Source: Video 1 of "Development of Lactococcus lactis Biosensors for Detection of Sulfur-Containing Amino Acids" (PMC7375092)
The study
The authors build Lactococcus lactis strains that report methionine or cysteine, either through growth or through a fluorescent reporter, and test how they respond to these amino acids.

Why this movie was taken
It is one of four movies comparing two cysteine reporter strains at low and high cysteine. This one shows WTcys: L. lactis MG1363, with its peptide transport systems intact, carrying the cys promoter fused to gfp on the chromosome. Cells grow on a thin layer of solidified chemically defined medium with 0.07 mM methionine and 0.07 mM cysteine (the low condition), at 30 °C. Single panel: overlay of bright-field (grey; cells dark) and GFP (green; reports cys promoter activity). 139 frames, 60x or 100x objective; frame interval and scale are not stated and no clock is printed.

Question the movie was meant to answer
How do the cells grow in low cysteine, and is the cys promoter active in them, as judged by green signal over time and between cells?

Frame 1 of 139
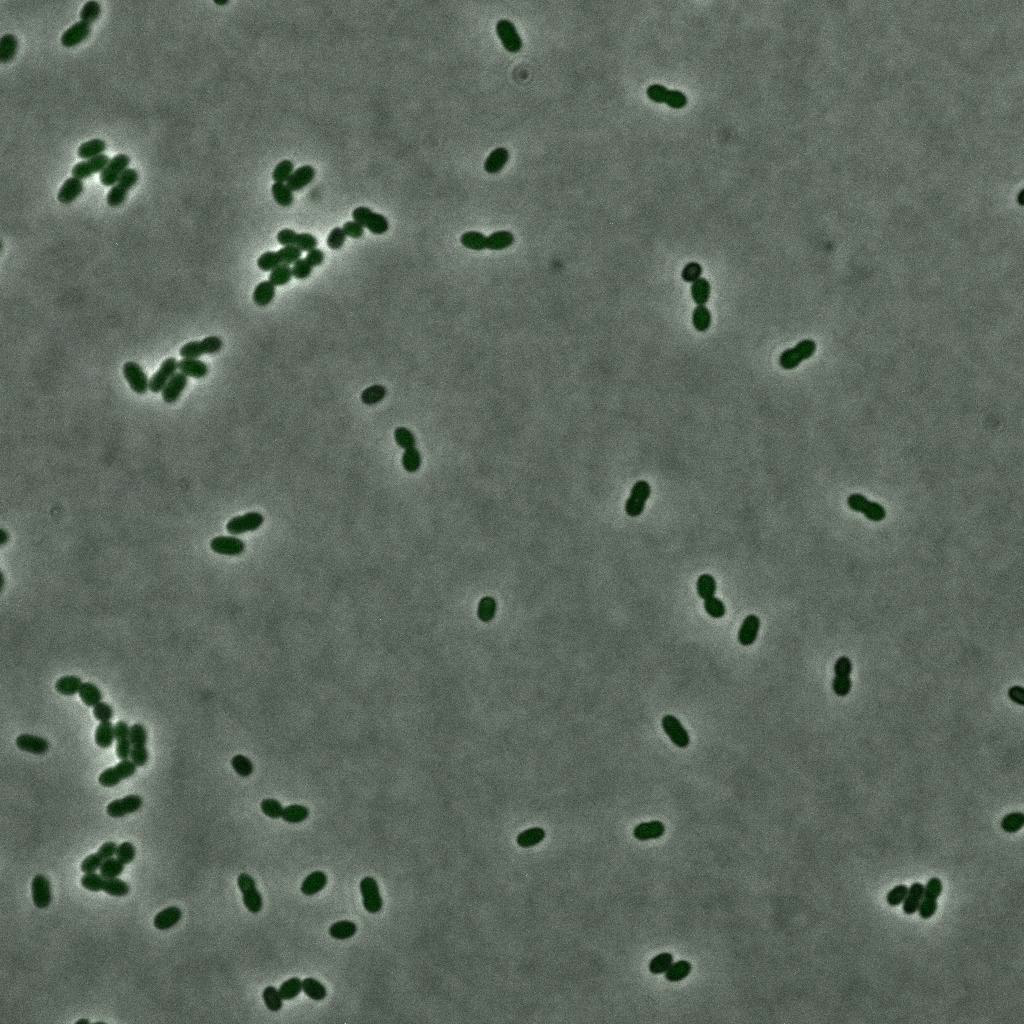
Lactococcus lactis MG1363 is an ovoid, non-motile Gram-positive bacterium that divides across its short axis, so daughters often stay joined as pairs and short chains. It needs sulfur amino acids for protein synthesis, and cysteine also feeds other sulfur metabolism. Because this strain keeps its peptide transporters, it could import peptides as well, but the defined medium supplies mainly free amino acids. In lactococci, the LysR-type regulator CmbR activates sulfur-assimilation and uptake genes when cysteine is scarce; the cys promoter probably answers to this kind of control. If so, low cysteine should favour gfp transcription, and the movie tests whether that happens as the cells grow.

At the start, the population is sparse, with single cells, pairs, short chains and a few clusters well separated on fresh medium. Many cells are constricted at the middle, so they were dividing when plated or are paused partway through; one frame cannot show which. Most carry a weak GFP signal, consistent with a promoter already active at a modest level, though stable GFP from the preculture or autofluorescence could contribute. A few cells look greyer, including a single cell and the pale-centred end cell of a three-cell chain; they may hold less GFP or be damaged.

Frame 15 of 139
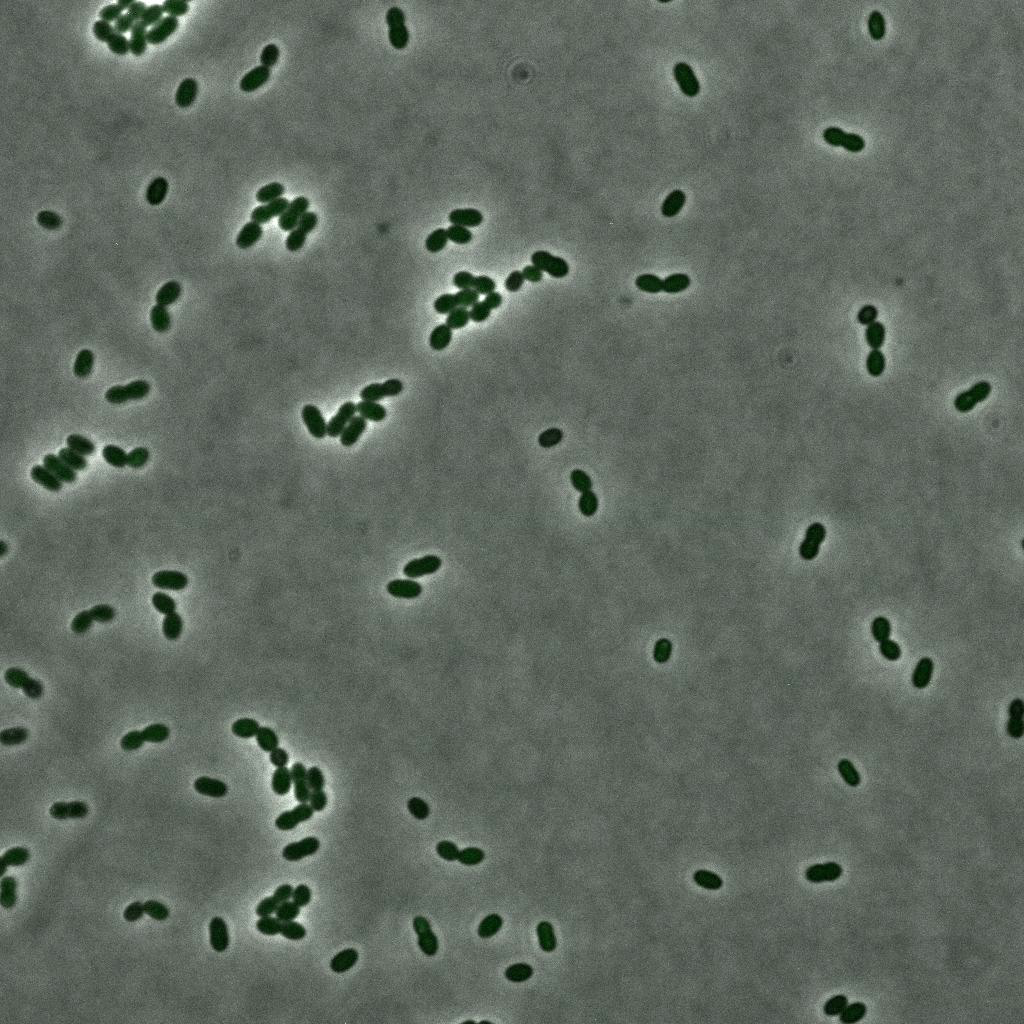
Most cells appear to be in lag: they keep their shape and I can follow no division to completion. Isolated cells stay single, and constricted pairs such as the one beside the grey cell stay joined at the same waist. Even the pairs that enlarge most gain only about 4–7% in area over the second half of this interval. This favours cells paused partway through division over active dividers, although the frame interval is unknown. The extra cells and clusters entered as the field drifted and are not progeny. After transfer, lactococci are probably adjusting amino acid uptake and biosynthesis before they can add much mass.

The GFP signal shows no sustained rise, so there is no evidence yet of stronger cys promoter activity; the weak signal could still be carried over. The paler interiors of a few cells could reflect focus. The grey single cell and the pale-ended chain remain distinct from their neighbours.

One three-cell cluster abruptly rearranges without clearly gaining a cell. As lactococci are non-motile, this was probably a passive pivot on the gel.

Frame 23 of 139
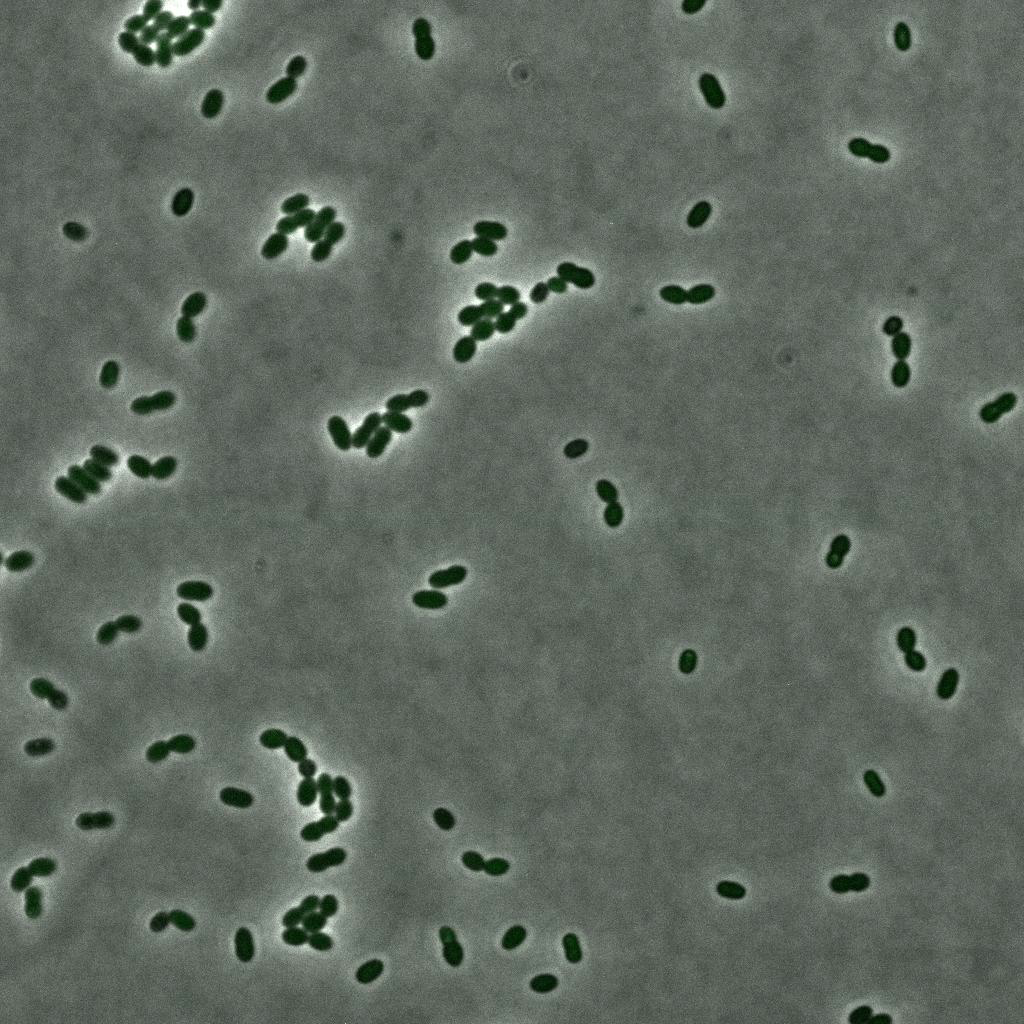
Most of the population remains in lag, but a few cells are already growing slowly. The pair beside the grey cell and the three-cell chain keep their lengths and waists, whereas a constricted pair among the sparse cells on the lower flank gains about 10% in area, and the rod-like pair toward the upper edge about 5%. In the curved chain's cluster, an elongated rod deepens its waist and its two halves become offset, so a septum begun earlier is probably being resolved. Low cysteine therefore permits slow wall growth in some cells, without yet adding a new generation.

A minority of cells is diverging. The grey single cell and a few others, including one single near the edge of the population and one member of a joined pair, now look paler and greyer, while neighbours in the same focal plane stay dense. This probably reflects loss of cytoplasmic contents, including any GFP, through a leaky envelope, making damage or early lysis more likely than merely low promoter activity. No cell has visibly burst, however, and the cause could be transfer stress or autolysis rather than cysteine shortage.

The intact cells' GFP stays weak without a sustained rise, so cys promoter induction is still not evident.

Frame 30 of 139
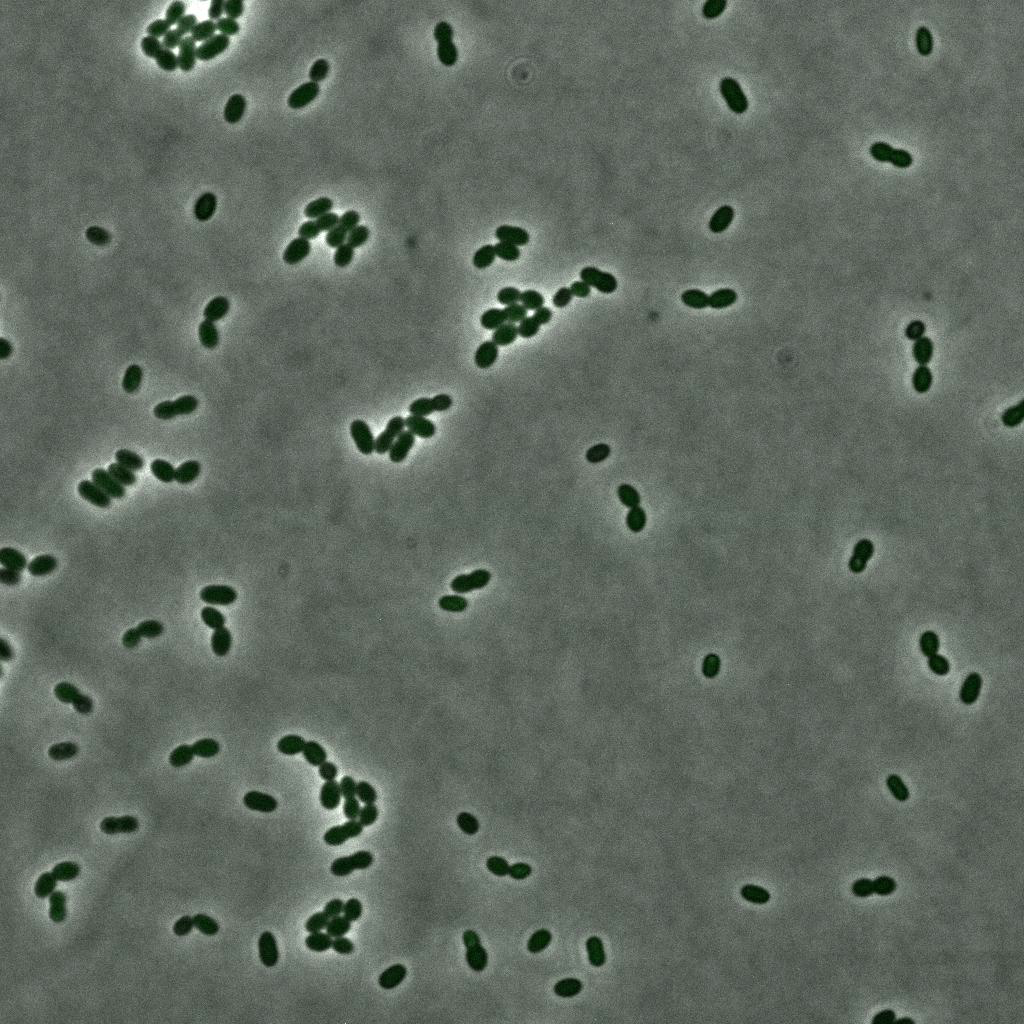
Most cells are still nearly static, but one has abruptly lost volume. In the two-by-one group near the middle of the population, the single cell lying beside a constricted pair shrinks by about a fifth within one frame step early in this interval, turns paler and stays small, while the adjacent pair keeps its size. Division would have left two daughters, and starvation would probably shrink a cell gradually. A sudden envelope breach fits better: turgor drops, the stretched peptidoglycan wall recoils and some cytoplasm leaks out. Autolysin activity or membrane damage could cause this, and nothing here ties it to low cysteine. One member of a pair among the scattered cells also ends smaller and paler.

The shrunken cell loses total GFP roughly in proportion to its area, so the signal per area barely changes. That fits leakage of some cytoplasm with the rest retained in a smaller envelope; it is not evidence for cys promoter induction, and it shows that paling need not mean complete GFP loss. Intact cells show no sustained GFP rise. A minority keeps growing slowly: the sparse pair on the lower flank lengthens by about 13%, and a rod in a compact cluster sharpens its waist towards two daughters.

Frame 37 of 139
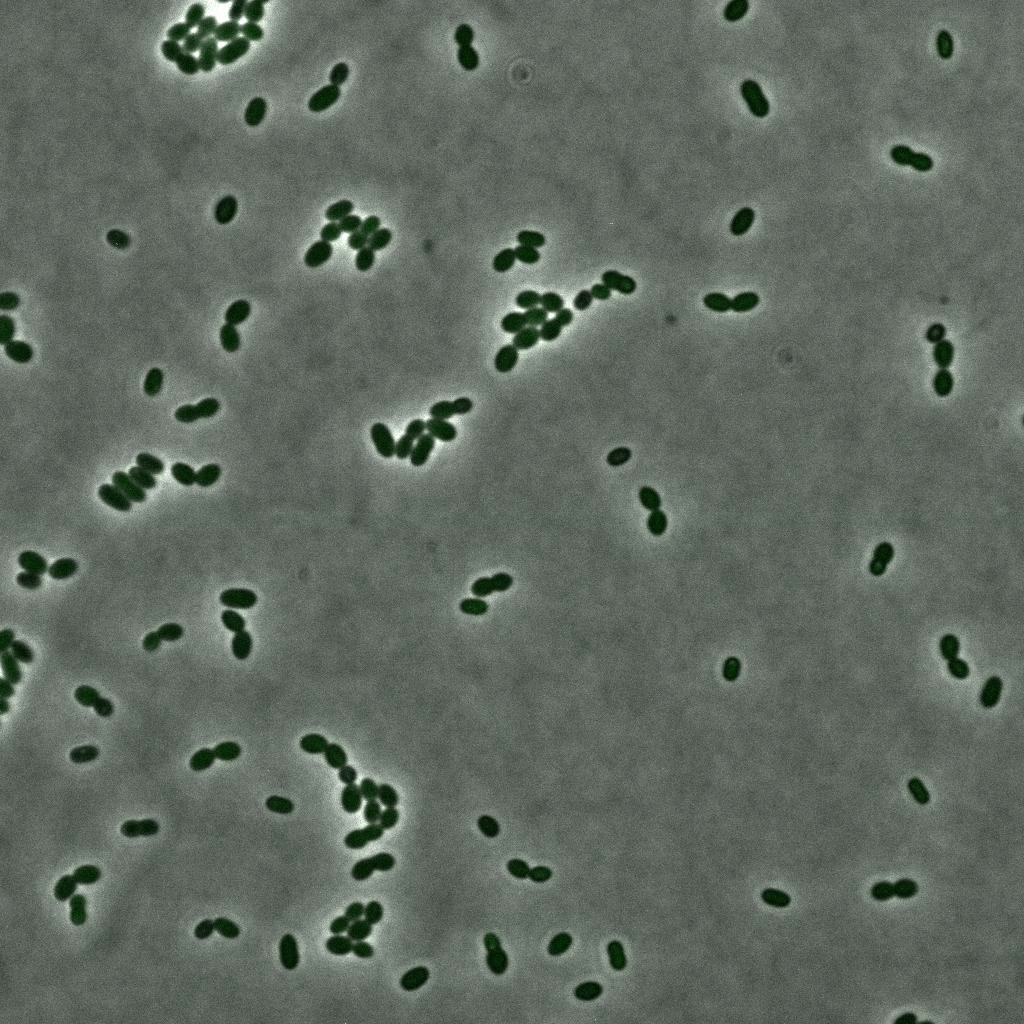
Sudden volume loss is spreading to more cells, while most of the rest of the population stays nearly static. In the three-cell group above the large central cluster, one outer cell shortens abruptly about midway through the interval, while its two partners keep their size. Slightly later, the isolated single cell beside the long curved chain shrinks by about a third within one frame step and stays small. Neither leaves a second daughter, so division does not explain the shortening. Because the losses are staggered and spare touching neighbours, a medium-wide osmotic shift is less likely than individual envelopes failing, probably through autolysin activity or membrane damage, with loss of turgor. The shrunken cells keep an outline, so the wall has not been fully dismantled.

A few intact pairs go on growing slowly, by about 5–7% in area. One of them, just above the stacked cluster, starts to kink at its waist as it enlarges, which suggests that its septum is being split. The newly visible cells along one edge drifted in. GFP flickers without a sustained rise, so cys promoter induction is still not evident. Whether low cysteine promotes the shrinkage cannot be judged without the high-cysteine comparison.

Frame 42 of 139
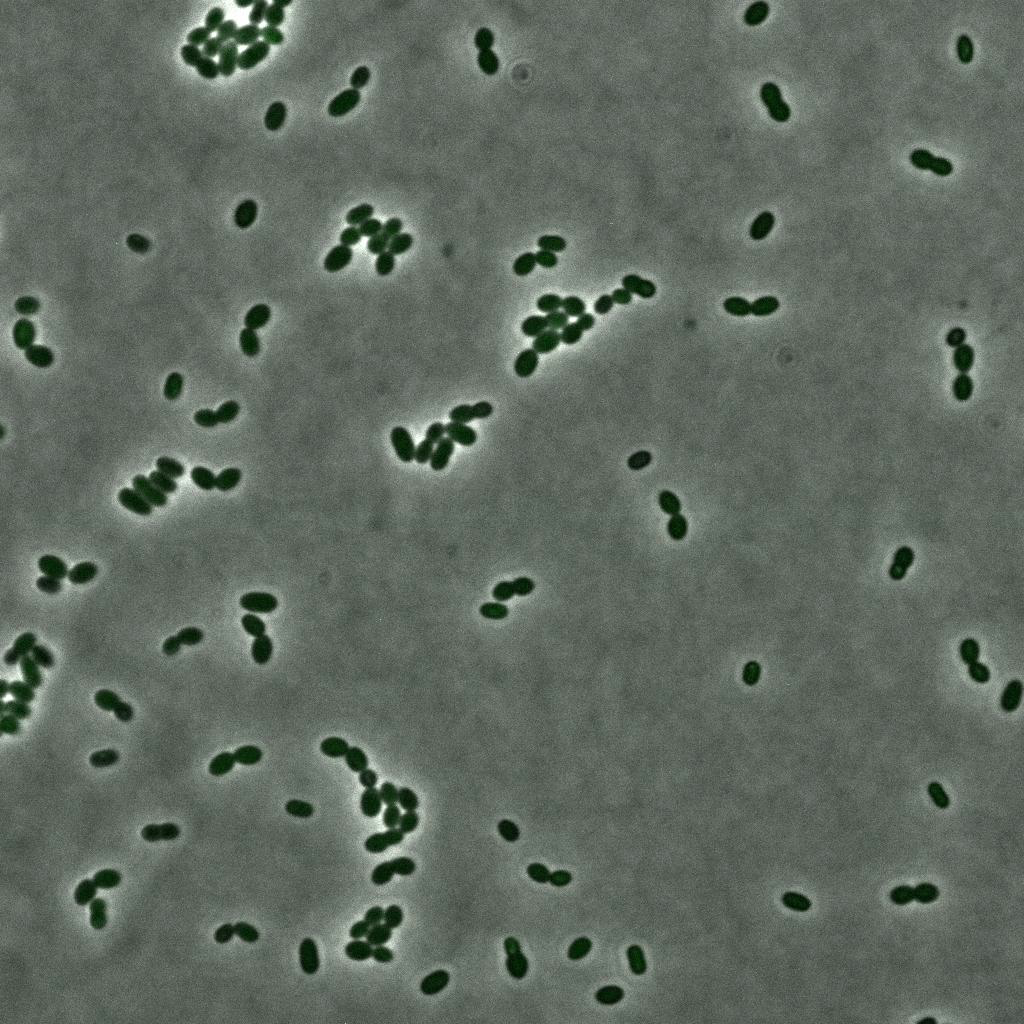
Most of the population is still nearly static, but several constricted pairs are resolving their septa while growing slowly. The smooth, rod-like pair toward the upper edge of the population becomes kinked with a clear waist, and the notch of the pair just above the stacked cluster deepens further. Both enlarge by about 4–6% in this interval, as does the pair beside the curved chain, whereas isolated non-growing cells do not change. Daughters are therefore separating as slow growth finishes a division cycle, not by wall cutting alone. In lactococci, the peptidoglycan hydrolase AcmA separates daughters and also contributes to autolysis, so both this splitting and the shrinkage could involve hydrolase activity; that link is a guess.

Volume loss continues: the middle cell of the trio above the central cluster abruptly becomes shorter, while its neighbours keep their size. The earlier shrunken cell beside its pair still shows relatively strong GFP, consistent with content retained in a smaller envelope. Intact cells show no sustained rise to indicate cys promoter induction.

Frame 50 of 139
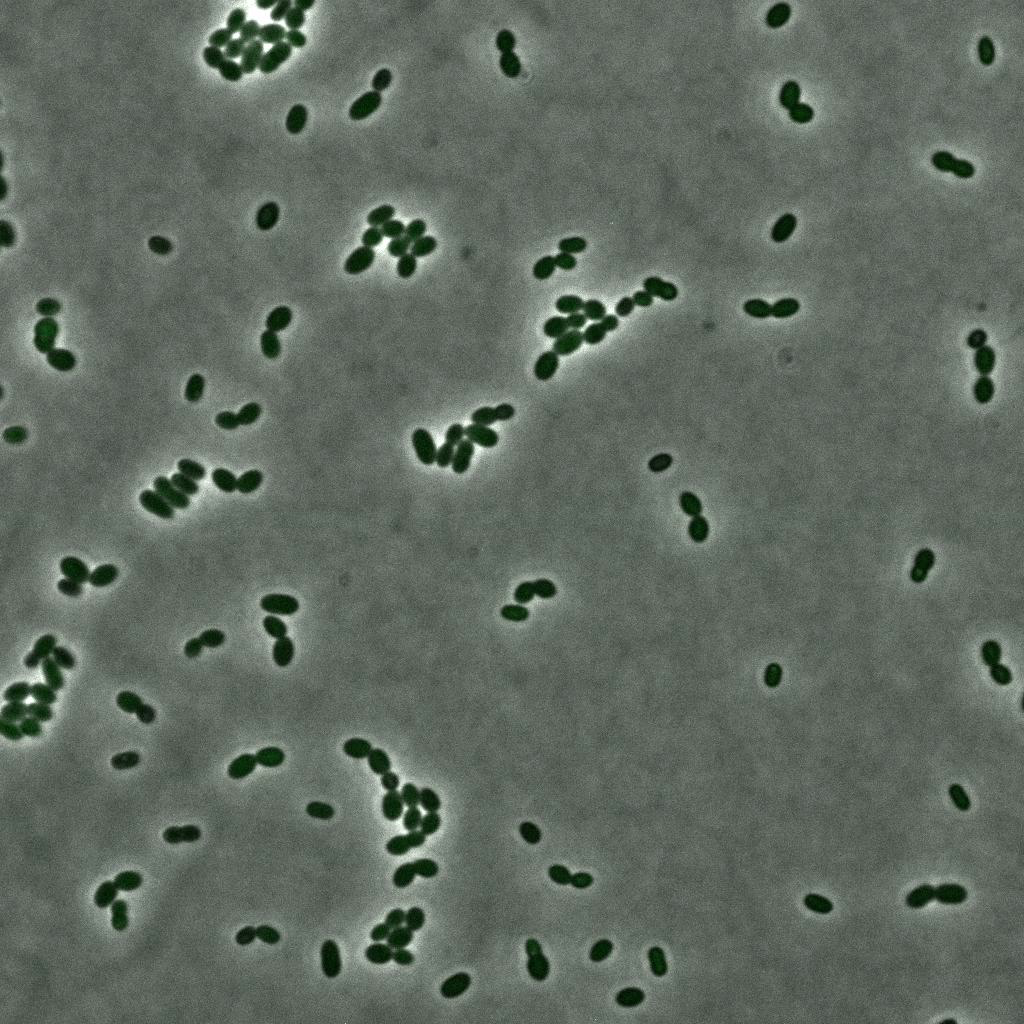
A minority of cells is now clearly leaving lag and adding mass, while most singles and pairs stay the same size. The upper pair that had kinked earlier folds into a sharp V, its two daughters meeting only at a corner, and it gains about 13% in area as it does so. A cell wall hydrolase, perhaps AcmA, probably cuts the shared wall unevenly, and the side still attached acts as a hinge for the growing daughters.

A constricted pair among the sparse cells on the lower flank of the population lengthens by roughly a quarter, gains about 30% in area and acquires a deeper waist. Splitting alone can lengthen a pair slightly as flat septal walls bulge into rounded poles, but it would not add this much area, and both daughters continue to elongate, so this is growth. The pair beside the curved chain grows by about 10%.

The shrunken and pale cells hold their size. GFP stays weak; growing pairs keep about the same signal per area, so some new GFP must probably replace what growth dilutes, but the change is too small to call cys promoter induction.

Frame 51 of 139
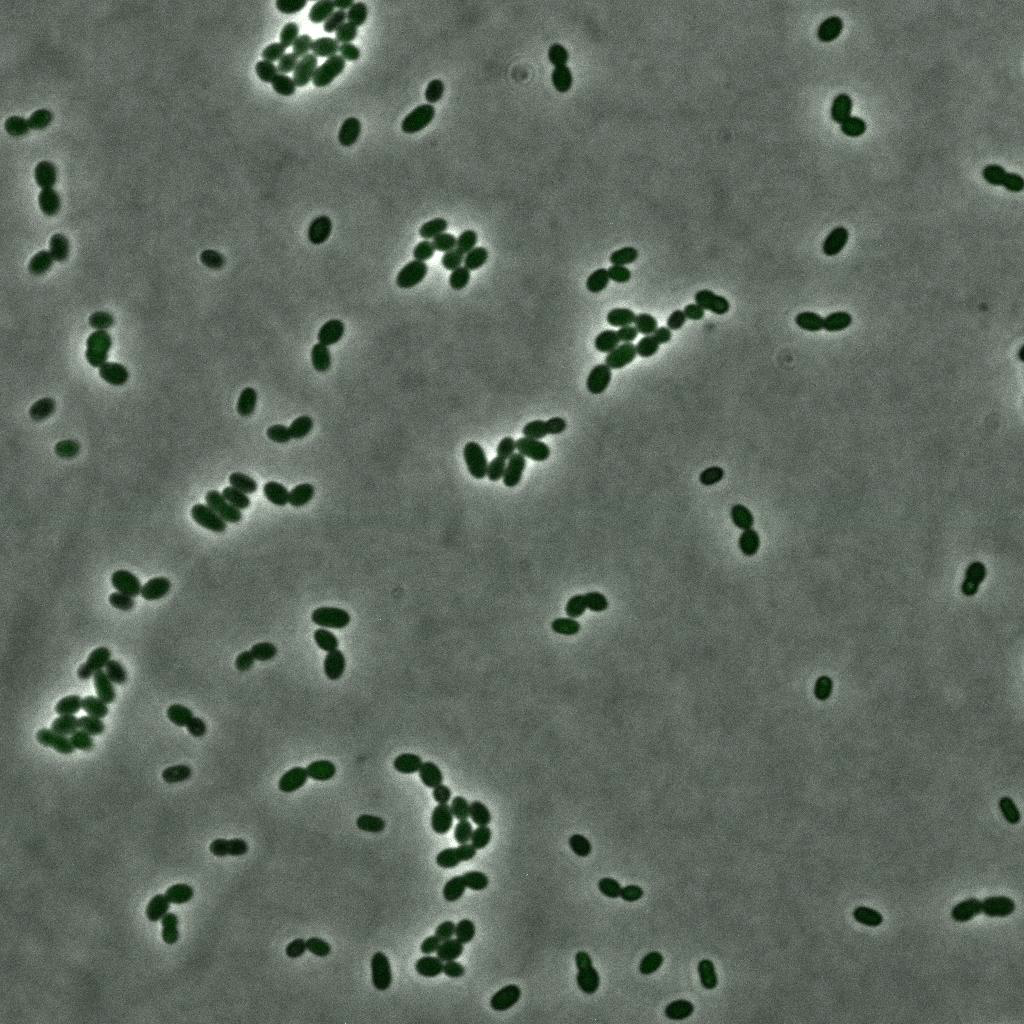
Little changes across this single frame step: there is no completed division and no new volume loss. The whole field shifts together while cells keep their spacing relative to each other. This is stage or gel movement rather than motility, which lactococci lack, and the extra pairs along one edge came into view rather than being born.

The V-shaped pair keeps its angle, while the growing pair on the lower flank lengthens by a few per cent, in line with its earlier rate. Steady wall growth and stepwise septal splitting can therefore proceed side by side. The shrunken and pale cells neither recover nor break up, consistent with a wall that still holds its shape around a damaged cell.

Intact cells keep a weak GFP signal. The slight brightening of one pair near the curved chain is within the usual flicker, so cys promoter induction is still not evident.

